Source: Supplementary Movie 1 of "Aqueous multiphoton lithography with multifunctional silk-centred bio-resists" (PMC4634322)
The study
The authors use a tightly focused, scanned femtosecond laser (800 nm, 120 fs pulses, 80 MHz, 60x oil objective, NA 1.35) to write small structures in water-based inks made from silk fibroin of Bombyx mori cocoons, and test whether this can be done close to living bacteria or cells.

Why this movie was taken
It is one of the "in situ" tests with bacteria. Live Escherichia coli BL21 are suspended in a silk ink containing methylene blue, a photosensitizer meant to help the laser crosslink the fibroin. The laser is programmed to draw a micro-triangle. The usual settings for this ink were about 75 mW per square µm (measured before the objective), 100 nm steps and 1,000 µs per point. The view is a single grey-scale panel with black bars at top and bottom; no fluorescent marker is mentioned. No clock or scale bar is visible in the frames supplied, and the frame interval is not stated. Many frames are repeats.

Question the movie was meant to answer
What happens to the ink, and to bacteria in and near the processed area, while the laser is writing?

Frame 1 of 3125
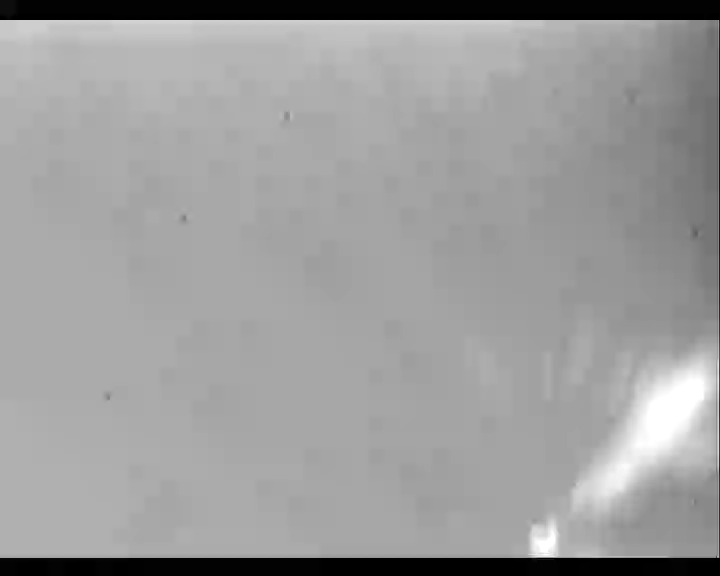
The system is a water-based protein solution carrying living cells. Silk fibroin chains, rich in glycine, alanine and serine with regularly spaced tyrosines, stay dissolved until something links them. At the laser focus, methylene blue should absorb two or more photons at once; the authors report that fibroin alone did not cure at this power, so the dye matters. In silk and methylene blue written this way, the set material holds dityrosine links and also β-sheets, the latter put down to laser heating to 70-100 °C [PMC7763742]. Because multiphoton absorption falls steeply away from the focus, E. coli a few micrometres off should be spared direct exposure, though oxidants or heat could injure cells in the focal volume. E. coli B strains lack flagellar genes and are non-motile [PMC3446290], so drift would more likely reflect Brownian motion or flow than swimming, and stillness would not mean death.

At this moment most of the ink looks uniform and still fluid, with no triangle recognisable. The small bright spot and its streak are probably the laser focus and the light scattered from it; the authors' pure-silk recording shows a similar flare although no line sets there, so the flare itself is not gel. The faint elongated patches beside the streak are probably fringes of that flare rather than bacteria. The tiny dark specks are dirt in the optics, since they recur in the same places in companion recordings. No cell can be identified securely, and viability cannot be read without a live/dead marker.

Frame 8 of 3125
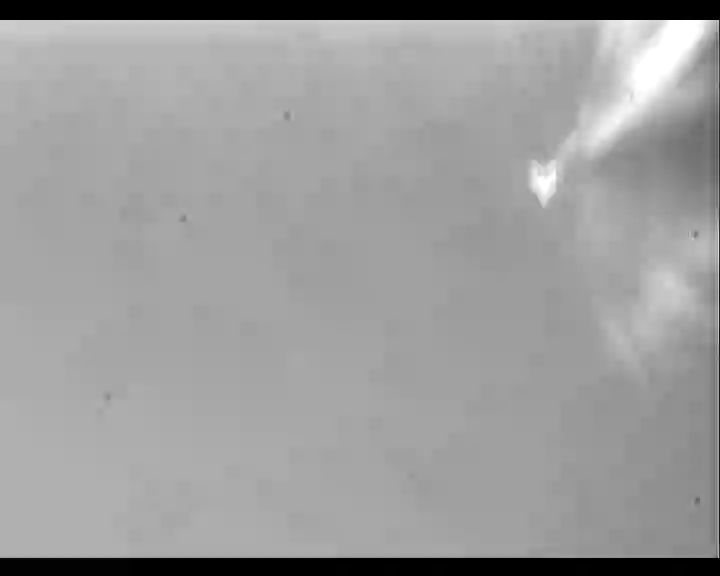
The laser focus has most likely been scanned to a new point in the ink, and I see no sign yet of fibroin crosslinking. The bright spot, which is probably the focus, and its streak shift together by about two-thirds of the field height while keeping their spacing and tilt. Scattered light must follow its source in this rigid way, whereas Brownian motion would scatter objects independently and E. coli B cells, which are non-motile, would not carry two objects in step.

The dark specks stay put, but because they sit in the optics they cannot say whether the sample moved. No body suspended in the ink can be followed yet to settle this, so a stage move is not fully excluded. The hazy patches beyond the spot belong to the same flare and are not new gel. Bacterial behaviour and survival remain unread, and no micro-triangle is recognisable.

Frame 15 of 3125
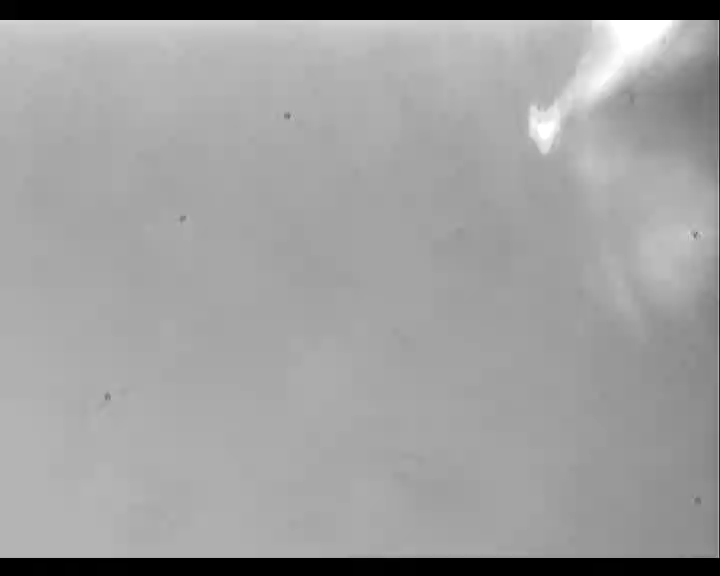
The focus has probably moved on along the same straight path, a short further step of the laser, with no fibroin gel recognisable behind it. The spot, its streak and the hazy patches all advance together by about a tenth of the field height in the same direction as before. The spot keeps its wedge-like outline as it travels, and the patches join the motion, as expected if all three are one focus and the light it scatters.

Gel would stay behind in the ink after the focus passes, and nothing does so visibly, although the early picture is heavily compressed and a weak trace could be lost. The dark specks do not follow, which only shows that the camera view is fixed. A few faint marks in the open ink might be defocused E. coli or compression detail, and none can be followed, so cell response remains unread.

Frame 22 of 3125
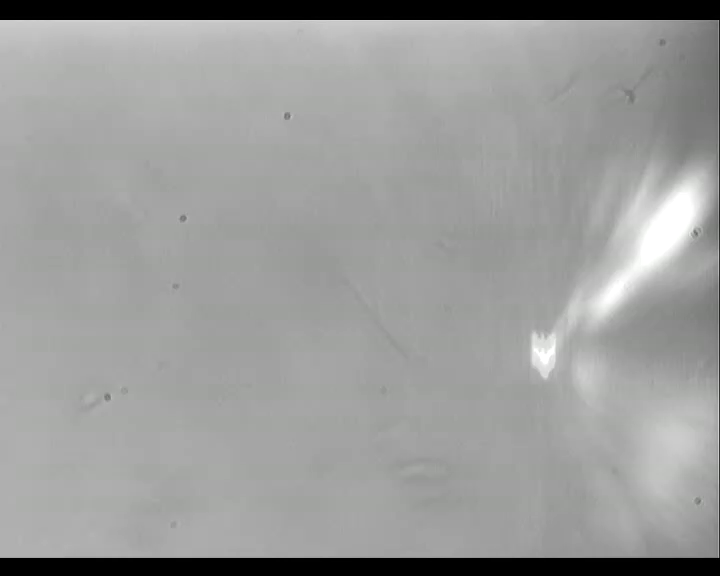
The laser is writing back and forth along one straight path, and the ink between passes shows no recognisable gel. The spot, streak and hazy patches jump together by roughly two-thirds of the field height, then come back part-way by the later frame, always at the same sideways position. Brownian motion, settling or steady flow would not give such a linked, one-axis reversal, but a programmed sweep of the focus would.

A thin straight line and a few short elongated bodies now come into view in the open ink as the picture sharpens. They do not follow the light, so it is the laser and not the sample that moves. The short bodies have the outline expected of E. coli rods, and the line could be a filamentous cell or a silk fibre. They scarcely move over so few frames, so drift cannot be judged yet. A wavy mark near the edge is dirt in the optics, as it recurs in the same place in companion recordings. Survival remains unread.

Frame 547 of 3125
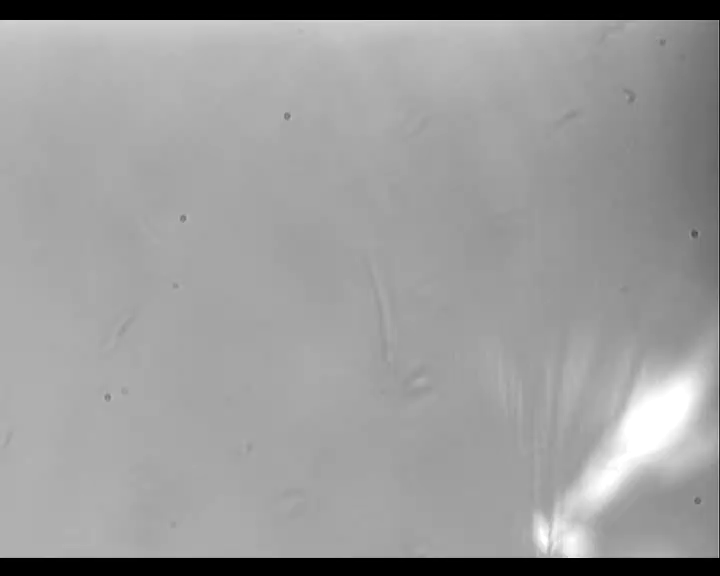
The elongated bodies suspended in the ink are probably E. coli, drifting and turning in fibroin that is still fluid around them. Since the previous note, the long thin one has moved and swung more upright, and the short rods lie in new places and orientations, while the dark specks and the wavy mark have not moved. Over a single back-and-forth of the bright streak the bodies barely shift, though some sharpen or fade, so slow Brownian motion or gentle flow, partly in depth, fits better than swimming, and E. coli B strains lack flagella. The long one could be a filamentous cell, a short chain or a silk fibre.

The focus is still sweeping the same straight path that it has covered many times since the start, as expected for the first side of the triangle. The fringes beside the streak travel with it and are scattered light, not structure in the ink. Any gel along the path is too weak here to separate from compression edges. Passive movement says nothing about whether the cells are alive.

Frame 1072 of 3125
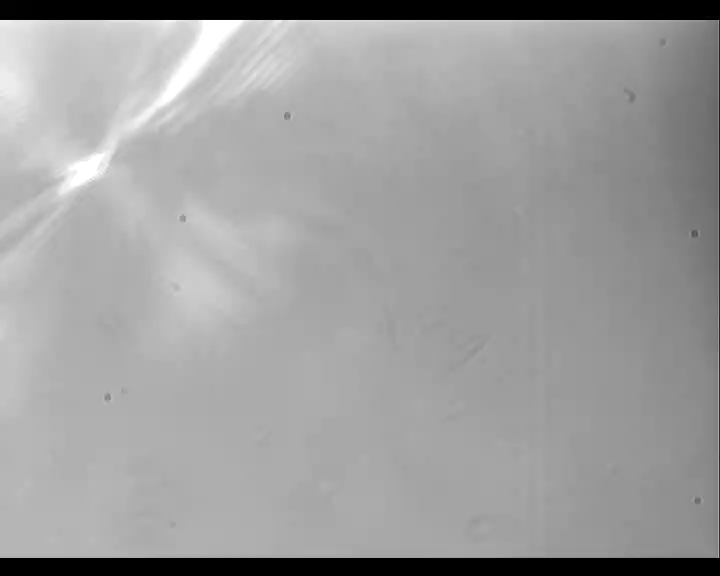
Fibroin along the first sweep path has probably set into a thin, lasting wall. A faint pair of parallel lines runs where the focus used to travel, and it stays in place when the light is far away. Gelled silk should be denser than the ink and so bend light more, giving weak contrast. The lines are barely visible and lie along the compression grid, but the authors' companion recording of a circle leaves the same paired outline along a curve, which compression cannot draw. The flare also grew by about a fifth over this side, as expected if the material at the focus scatters more with each pass.

The focus left that path at about frame 803 and now travels only along a slanted one, at roughly 60° to it, as expected for the second side of a triangle.

A rod, probably an E. coli cell, lies one to two rod lengths from the lines and tilts slightly within a single scan. The ink around it therefore still seems fluid, with setting confined near the focus. The longer body stays near its old place but fades. No bursting or bubbles appear, but survival remains unread.

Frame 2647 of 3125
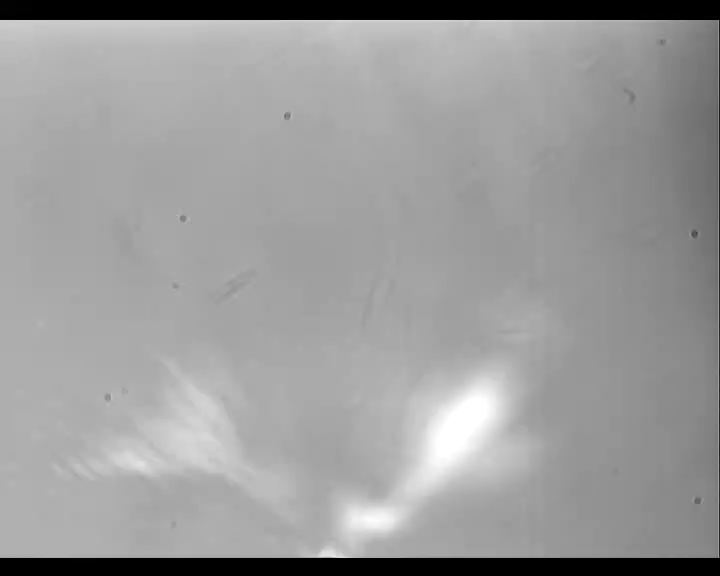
The laser has finished the second side of the triangle and, since about frame 2080, writes the third, which slopes the opposite way and again lies at about 60° to the first side. A fine oblique pair of lines, absent before this side was written, now marks the second path. It strengthens with repeated passes until the focus leaves, and a weaker trace persists afterwards. It runs across the compression grid and stays when the light is elsewhere, so it is most likely set fibroin. The first side keeps only a very faint trace.

Two rods, probably E. coli, meet the second path while it is still being scanned. One hovers at the path from about frame 1380 to 1765, then passes to the outside of the triangle by about frame 1890 and moves farther off. The other drifts up from inside and lies against the path from about frame 1930 to 2050. Their depth relative to the focus is unknown, so they may pass above or below it.

Away from the path, rods still drift and turn; one swings from nearly level to clearly tilted around the latest frames. The ink there has not set. None is seen to burst or give off a bubble. The blocky spot and its broad lobe are the focus and its flare on the new path. Survival remains unread.

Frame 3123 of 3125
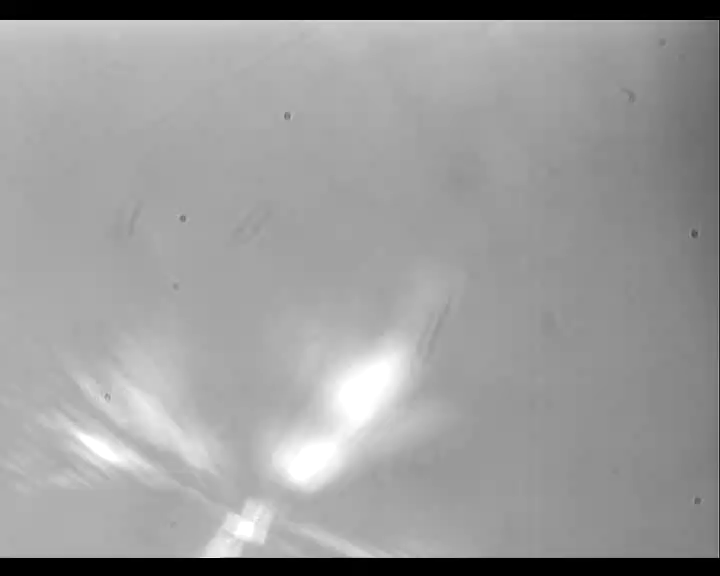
Setting of the fibroin has stayed confined to the drawn lines, and the ink away from them still lets the E. coli-like rods move at the end of the movie. The focus leaves and returns along the same slanted line, the third side, while its streaky fans travel with it as scattered light. When the light is elsewhere, a faint pair of parallel lines now lies along this third path, where none existed before it was written, and the oblique trace of the second side is still there. All three sides therefore leave a mark inside the field, although the corners lie outside it. Contrast stays weak, as expected if young, hydrated silk gel nearly matches the ink optically.

One rod drifts across the trace of the first side, which is no longer being written: it lies inside the triangle until about frame 2800, tips toward end-on, and from about frame 2920 stays blurred just outside. It may have passed above or below the wall, so this does not test whether the wall is solid. Late in the movie, a long rod drifts only slightly as the bright lobe passes beside it, and another steepens, as expected for Brownian motion in depth. Neither is dragged or burst, but the lobe is stray light, so closeness to it does not prove exposure at the focus. Survival is not shown.

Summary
Silk fibroin is dissolved protein that sets where its chains become linked. In silk and methylene blue written with a femtosecond laser, the set material holds dityrosine links and heat-driven β-sheets [PMC7763742], and multiphoton absorption confines this to the focus. The moving bright spot is the scanned focus and its scattered light. It sweeps one straight side until about frame 803, a second side at about 60° to it until about frame 2080, and the third side, sloping the other way, to the end. Each side leaves a faint pair of parallel lines: the first most clearly just after frame 803, the second strengthening up to about frame 2070 and persisting more weakly afterwards, the third visible by the last frames. Rods that are probably E. coli come into view by frame 22 and keep changing place and tilt to the end, so the surrounding ink stays mobile. Brownian motion or slow flow explains this without swimming. The frame interval is unknown.

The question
The movie answers partly. For the ink, it shows setting along the three programmed sides while the ink around them stays fluid. The lines appear only where the laser has drawn, stay when the light is elsewhere, and match those in the authors' circle and line recordings, whereas their pure-silk recording leaves none. That the lines are gel is therefore very likely, though no stain or rinse proves it here, and the corners of the triangle lie outside the view. For bacteria, one rod hovers at the second side and crosses it while it is being written (frames 1380-1890), another lies against it (about 1930-2050), and a third drifts over the finished first side (about 2800-2920). None is visibly burst, and no bubbles form. Because depth is unknown, these crossings may pass above or below the focus, so the effect inside the processed volume is unanswered. Survival is not shown: passive motion continues in dead cells, and there is no viability marker. The authors report that most bacteria stayed alive and that a few were caught by the laser.

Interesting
First, the authors describe bacteria swimming across the written areas, and rods do cross here. Yet E. coli B strains lack flagellar genes and are non-motile [PMC3446290], and the crossings are slow and come with tumbling and loss of focus. Passive drift is the likelier cause. I am fairly sure of the crossings and less sure of their cause. Tracking live and killed cells in the same ink, with a known frame interval, would separate the two.

Second, one body is much longer than the other rods, and it turns but stays near one place for about 2,000 frames. It could be a filamentous cell, as E. coli forms when division is blocked, a chain, or a silk fibre. Confidence is low. Membrane and DNA stains, plus cell-free ink, would separate these.

Third, the flare grows while each side is written, by about a fifth, twofold and a third in turn. A focus passing through ever denser silk would scatter more, so flare size might report setting in real time, but focus drift could also contribute. Confidence is moderate. Recording dityrosine fluorescence beside the scattered light would test this, and a live/dead stain would show whether cells touching a wall survive.

